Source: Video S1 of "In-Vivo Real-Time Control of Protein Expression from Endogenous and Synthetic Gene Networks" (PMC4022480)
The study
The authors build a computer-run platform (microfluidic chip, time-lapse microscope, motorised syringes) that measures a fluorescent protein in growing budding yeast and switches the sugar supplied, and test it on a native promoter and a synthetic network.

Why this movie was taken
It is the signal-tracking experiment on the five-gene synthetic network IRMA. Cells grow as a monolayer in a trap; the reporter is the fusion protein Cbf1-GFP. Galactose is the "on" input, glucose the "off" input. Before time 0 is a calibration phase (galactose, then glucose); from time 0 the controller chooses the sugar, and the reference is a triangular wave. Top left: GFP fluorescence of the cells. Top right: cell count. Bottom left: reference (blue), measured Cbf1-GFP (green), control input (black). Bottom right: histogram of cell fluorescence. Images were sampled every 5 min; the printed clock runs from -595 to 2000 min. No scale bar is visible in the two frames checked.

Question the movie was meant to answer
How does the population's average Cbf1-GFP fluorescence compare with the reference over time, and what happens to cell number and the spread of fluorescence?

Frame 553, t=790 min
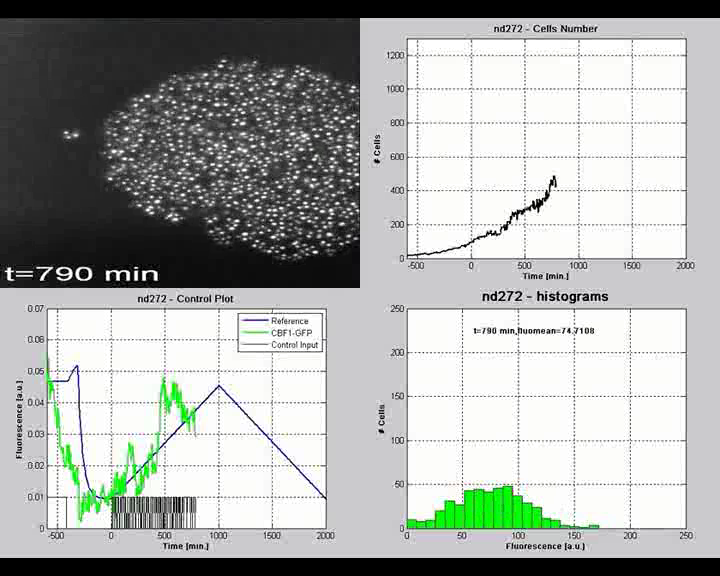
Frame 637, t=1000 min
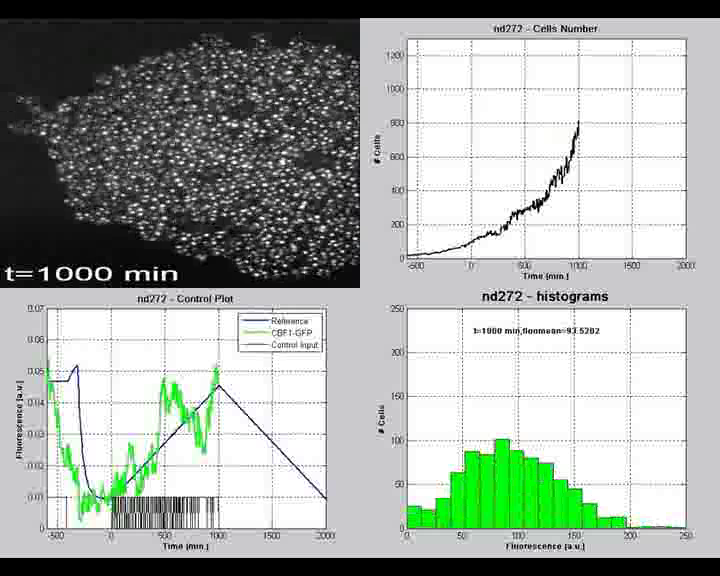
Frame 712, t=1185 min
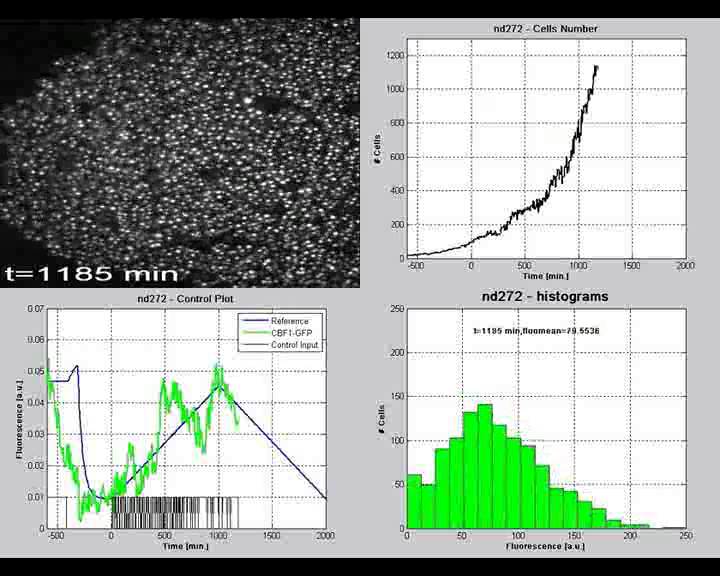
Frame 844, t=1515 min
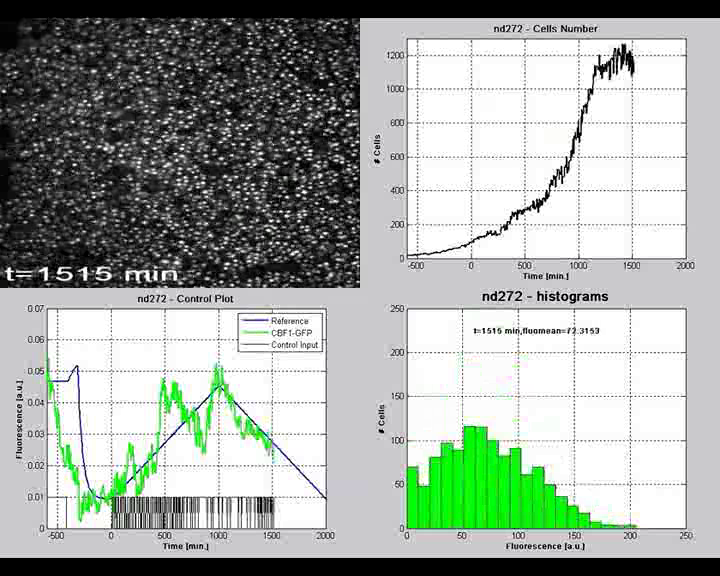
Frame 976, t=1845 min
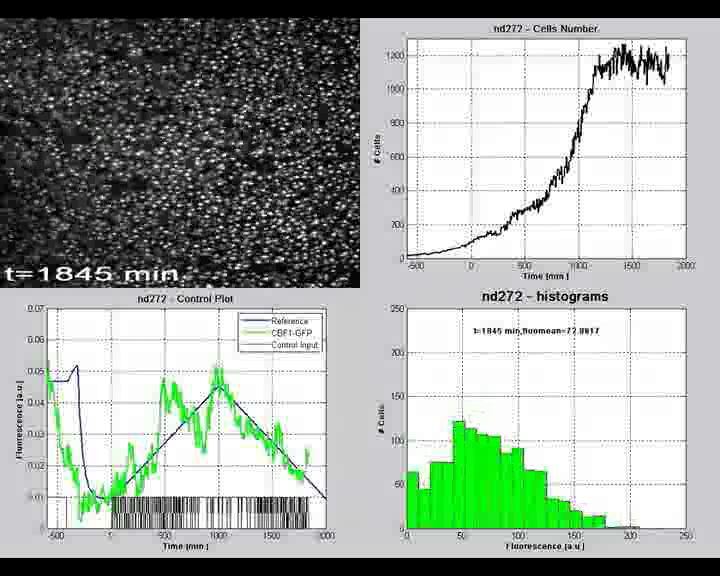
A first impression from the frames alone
Sheet growth appears to speed up as Cbf1-GFP falls. Shown: doubling times estimated from how fast neighbouring cells move apart shorten from about 4-5 h (605-790 min, output mostly 0.03-0.046) to about 4 h (1000-1185 min), 3.3 h (1185-1515 min), 3.2 h (1685-1845 min) and near 3 h (1845-2000 min, output near or below 0.02). Growth and reporter level therefore run in opposite directions over about 1,400 min. Known: growth dilutes a stable protein, sugar affects yeast growth, and Cbf1 has roles at centromeres and in methionine synthesis. Inference: growth may act as a hidden second actuator. Glucose would lower output by shutting off Swi5 and also by speeding dilution, or high network activity may burden cells. This could help explain why the descent tracks better. There are only about five estimates, all confounded with time and with the sheet filling the field.

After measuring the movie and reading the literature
Yeast sheet speeds up; reporter link unproven
In this one experiment the yeast sheet grows about twice as fast at the end as at 10-13 hours, but the speed-up follows elapsed time and shows no clear extra link to the reporter level; its cause is untested.

What cannot be tested comes first: this is one sheet in one experiment, with time, sugar and reporter confounded. The falling-only experiment (Fig 9) has no movie, and my attempt to digitise sugar duty failed its calibration. Causes below are therefore inference.

The growth observation survives. Tracking how neighbouring cells separate gives an expansion rate of 0.118 per hour at 605-790 min (doubling 5.9 h), 0.155 at 1000-1185, 0.200 at 1185-1515 and 0.230 at 1845-2000 (3.0 h). All 16 bins after 1200 min exceed all 8 at 600-1000 min. Expansion added artificially to real frame pairs was recovered with slope 0.90-1.09 at 9 of 9 times, and packing is nearly constant after 700 min. Values before about 600 min are biased low by merging colonies.

The proposed link to Cbf1-GFP is not supported. Across 28 bins the raw correlation is -0.64, but output and time correlate at -0.83. Removing a straight, quadratic or cubic time trend leaves +0.14, 0.00 and -0.01; time alone explains 0.69 of the variance and output adds nothing visible. At matched output, 3 of 3 early bins grow at 0.13-0.16 and 5 of 5 late bins at 0.19-0.23. At 0-320 min, with low output, colony area and counts grew at only 0.09-0.14. Against this reading, removing just a step at 1150 min leaves a weak negative correlation (-0.17, p=0.02 in 25-min bins; -0.22, p=0.11 in 50-min bins). A small effect is not excluded.

As an actuator the effect would probably be small: the IRMA model's loss constant, about 0.022 per min, makes the growth change 6-8% of removal, unless the fusion protein is more stable. Tracking is better on the descent (RMSE 0.0033 against 0.0075), but this reflects the 430-1000 min excursion; 0-430 min was tracked at 0.0040.

What drifts is unknown. Colony area suggests slowing when switching began (0.186 to 0.094 per hour), with counts less clear. Extra glucose late may contribute, though growth was already about 0.19 at 1200-1300 min while galactose predominated by eye. Video S2, in nearly constant galactose, shows no sustained acceleration (0 of 1), which counts against time in the chip alone.

The paper's S20 count plateaus as the field overflows. S21, S24 and S25 contain no growth data. The nearest opened paper, PMC6624017, already reads growth from yeast monolayer motion; only this particular day-long rise is left as new.

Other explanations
1. Growth as a hidden second actuator. For: faster growth on the descent; RMSE 0.0033 against 0.0075 on the ascent. Against: the ascent error is mainly the 430-1000 min excursion (0.0093); 0-430 min was 0.0040. The IRMA model lists a loss constant of 0.022 per min (1.3 per h; read as Cbf1's from table order), so a 0.08-0.1 per h change would alter loss by 6-8%; a stable fusion protein in vivo would make this larger. In Fig S24 Cbf1-GFP falls faster than the model during calibration, even in galactose, so the model's loss is itself uncertain. 0.1.
2. Burden of high network activity. For: raw r=-0.64 and the step-only residuals -0.17 to -0.35. Against: residuals near 0 after smooth time removal, no relation in 8 ascent bins, slow growth at low output early. 0.1.
3. More glucose late speeds growth. For: the nearly all-galactose S2 colony grows at 0.03-0.06 per h; 0.186 in continuous glucose by area. Against: 0.19 per h already at 1200-1300 min while galactose predominates by eye, and slower growth in the glucose-rich 0-200 min. Switch density shows no relation after time (r=+0.06), but duty itself was not measured. 0.3 as a contributor.
4. Measurement artefact. Spike-in and density checks exclude it as the source after 700 min; likely contributes at 400-700. 0.1.
5. Selection of faster or low-GFP cells. CV rises from 0.4 to about 0.58. Untested. 0.1.
6. Overflow: vertical strain falls to about 0 while horizontal rises. It redirects flow; an effect on nutrient supply is untested.
Not mutually exclusive.

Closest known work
Nearest opened: PMC6624017 (passages): microfluidic yeast monolayers whose front velocity rises for 2-4 h then plateaus, with growth varying in space along nutrient gradients. Same: growth read from sheet motion, rising after a sparse start. Differs: constant glucose, no gene circuit, hours not a day. Left as new: only that local expansion in this one IRMA run roughly doubles between 10-13 h and 33 h under sugar switching.
PMC6211830 (passages): history-dependent sugar adaptation; reviews faster galactose re-adaptation. Same idea; not rapid switching in IRMA, which rewires GAL4.
PMC9518899 (passages): theory of burden and dilution feedback, the reader's proposed mechanism; not shown by this movie.
PMC2784219 (opened): IRMA model constants. PMC10853785 and PMC6212832: abstracts only.

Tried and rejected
Sugar duty from the plotted input: failed calibration, so sugar is by eye only. Early isolated-colony velocimetry: too noisy (lower colony -0.02±0.03 per h). Density and mask before about -200 min: invalid from display stretching. Peak counts before -200 min: noise-limited. Histogram-area counts: dropped. Lagged correlations after detrending: |r| up to 0.23 in 50-min bins from 600 min and up to 0.38 (-0.38, one lag) from 700 min; in 100-min bins from -0.44 to +0.60 on 10-14 points, mixed in sign. Sheet before 600 min excluded from correlations because colonies were merging.

